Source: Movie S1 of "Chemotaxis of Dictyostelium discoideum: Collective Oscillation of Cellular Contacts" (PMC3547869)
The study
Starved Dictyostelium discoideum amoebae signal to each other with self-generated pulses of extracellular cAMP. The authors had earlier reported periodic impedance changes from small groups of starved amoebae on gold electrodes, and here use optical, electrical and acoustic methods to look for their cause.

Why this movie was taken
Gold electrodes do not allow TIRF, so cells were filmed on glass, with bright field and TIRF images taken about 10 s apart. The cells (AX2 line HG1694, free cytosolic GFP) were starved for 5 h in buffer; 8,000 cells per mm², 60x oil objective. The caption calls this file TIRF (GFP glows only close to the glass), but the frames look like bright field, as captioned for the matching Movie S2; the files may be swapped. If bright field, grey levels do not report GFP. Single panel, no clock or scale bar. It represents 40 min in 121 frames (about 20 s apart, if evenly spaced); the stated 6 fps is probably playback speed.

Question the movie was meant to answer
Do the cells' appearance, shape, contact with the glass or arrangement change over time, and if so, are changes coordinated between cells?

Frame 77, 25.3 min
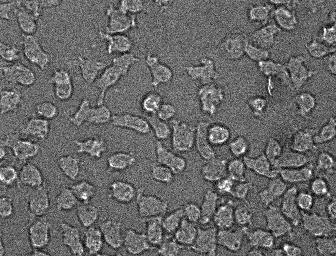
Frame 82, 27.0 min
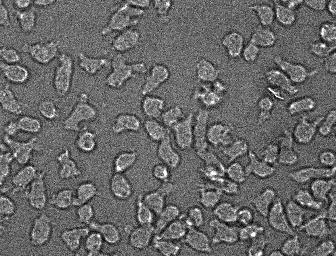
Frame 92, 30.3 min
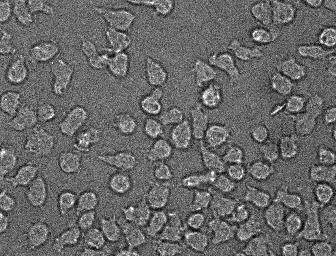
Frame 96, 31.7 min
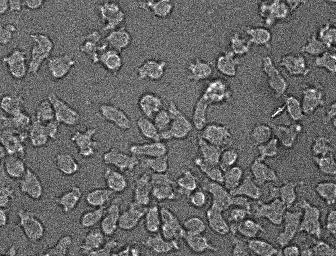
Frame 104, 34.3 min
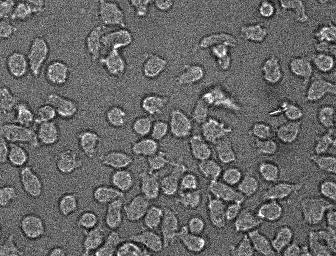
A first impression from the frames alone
An end-to-end cell pair appears to survive a contraction that separates other contacts. Frames: from about 26-27 min a long thin cell meets the tapered tip of the cell below it. The pair still lies tip to tip at 28.3, 29.7, 30.3, 30.7 and 32.0 min, through the compact phase near 29 min, and the upper cell stays strap-shaped while neighbours become ovals. This contradicts the pattern in the notes that contraction undoes contacts. Inference: it may be the first adhesion strong enough to resist cortical tension, a precursor of a stream, or the strap may be held long by tethering at both ends and so be unable to round.

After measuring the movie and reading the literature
Two touching amoebae: probably an ordinary, temporary contact
Two crawling amoebae stayed nearly tip to tip while their neighbours rounded up but came apart about two minutes later, and since 50 of 101 tracked close pairs in the same film also stay close through that phase, one such pair is not evidence of an unusually strong bond.

What cannot be tested comes first: there is no adhesion marker, mutant, force measurement or second field, so adhesion strength is unknown. The two other files are the same cells, and the strap is too dim in TIRF to show the junction.

Starved Dictyostelium amoebae in this film alternate between a rounded, slow phase and a spread, motile phase, with a period of about 17 frames. The first reader saw a strap-like cell and a tapered cell below it still tip to tip through the compact phase near 29 min, and proposed strong adhesion or tethering.

The single pair is real and can be followed, and circularity peaks at frame 88. But the closeness is weaker and shorter than reported. The brightest path between the cells is at background level in frames 86-90 and at dark-halo level in 91-93. A gap is plain in 95-96; at 97, cited as still joined, only a thin tip points back. So the pair passes one compact phase and parts in the next motile phase. The strap shortens from about 39 to 32 pixels at the compact peak and is still long just after the lower gap opens, which argues against the lower tether. Its upper end touches a raised cell, so an upper attachment remains possible.

How unusual is this? Of 101 tracked pairs starting within 5 pixels, 50 stayed within 7 pixels across the compact phase, against 26 of 77 across the motile phase, with the same direction in 7 of 7 cycles. End-to-end pairs did no better than others in the compact phase: 16 of 31 against 34 of 70. One surviving pair therefore needs no special bond.

Two results cut against me. Only 7 of 313 unmerged pairs had so bright a junction, though seed placement and exclusion of merged pairs favour this pair. And the compact-motile difference disappears if pairs lost by tracking are counted as surviving: 75 of 126 against 63 of 114. All these counts measure proximity, not membrane contact.

The source paper reports reversible clustering, and its less clustered image still holds many clusters; no figure viewed, including S2-S7, plots pair lifetimes. Contacts lasting over five minutes, dependent on TgrB1, were measured in a non-chemotactic mutant (PMC7213982). I infer an ordinary transient contact, at about 70%; the mechanism is untested.

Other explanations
1) Unusually strong adhesion, a stream precursor (about 10%). For: close junction through one compact phase, bright compared with unmerged pairs. Against: n = 1; half of tracked pairs also persist; the pair parts at 95-96 and no file forms from it. 2) Strap held long by tethering at both ends (about 5%). Against: it shortens at the compact peak and is still long after the lower gap opens. Its upper end touches a bright, raised cell in 94-104, so an upper attachment is possible. 3) Proximity without any contact (about 15%): path brightness never reaches cell level; resolution cannot decide. 4) Strap shape set by the round cells either side, or an intrinsically long cell: compatible with any of these, untested. 5) Splicing or drift: no jump in frame differences.

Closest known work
Nearest opened: PMC7213982, contact following in a non-chemotactic Dictyostelium mutant: half of two-cell contacts last over 300 s, almost 60% of those are head-to-tail following, and contact is mostly lost before 300 s without TgrB1; it cites tail-following in wild-type streams. Same: end-to-end pairs lasting minutes. Differs: mutant on agar, no cAMP-driven contraction. PMC3547869 (source, opened): reversible clustering in the same experiment, population level only. Left as new: at most the pair-persistence rate per phase, which is not secure. PMC5445419 (search listing only, not opened): streams are head-to-tail arrangements.

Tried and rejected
Automatic tracking of this pair (segmentation breaks the strap and misses the tip), so it was scored by eye and path brightness, not by the rule used for the 101 pairs. TIRF test of the junction (strap too dim). End-to-end contacts as a longer-lived class: no difference in the compact phase; motile numbers small (4 of 12 strict; 14 of 40 v 135 of 224 at loose limits, i.e. shorter-lived). Splices: no jump seen.

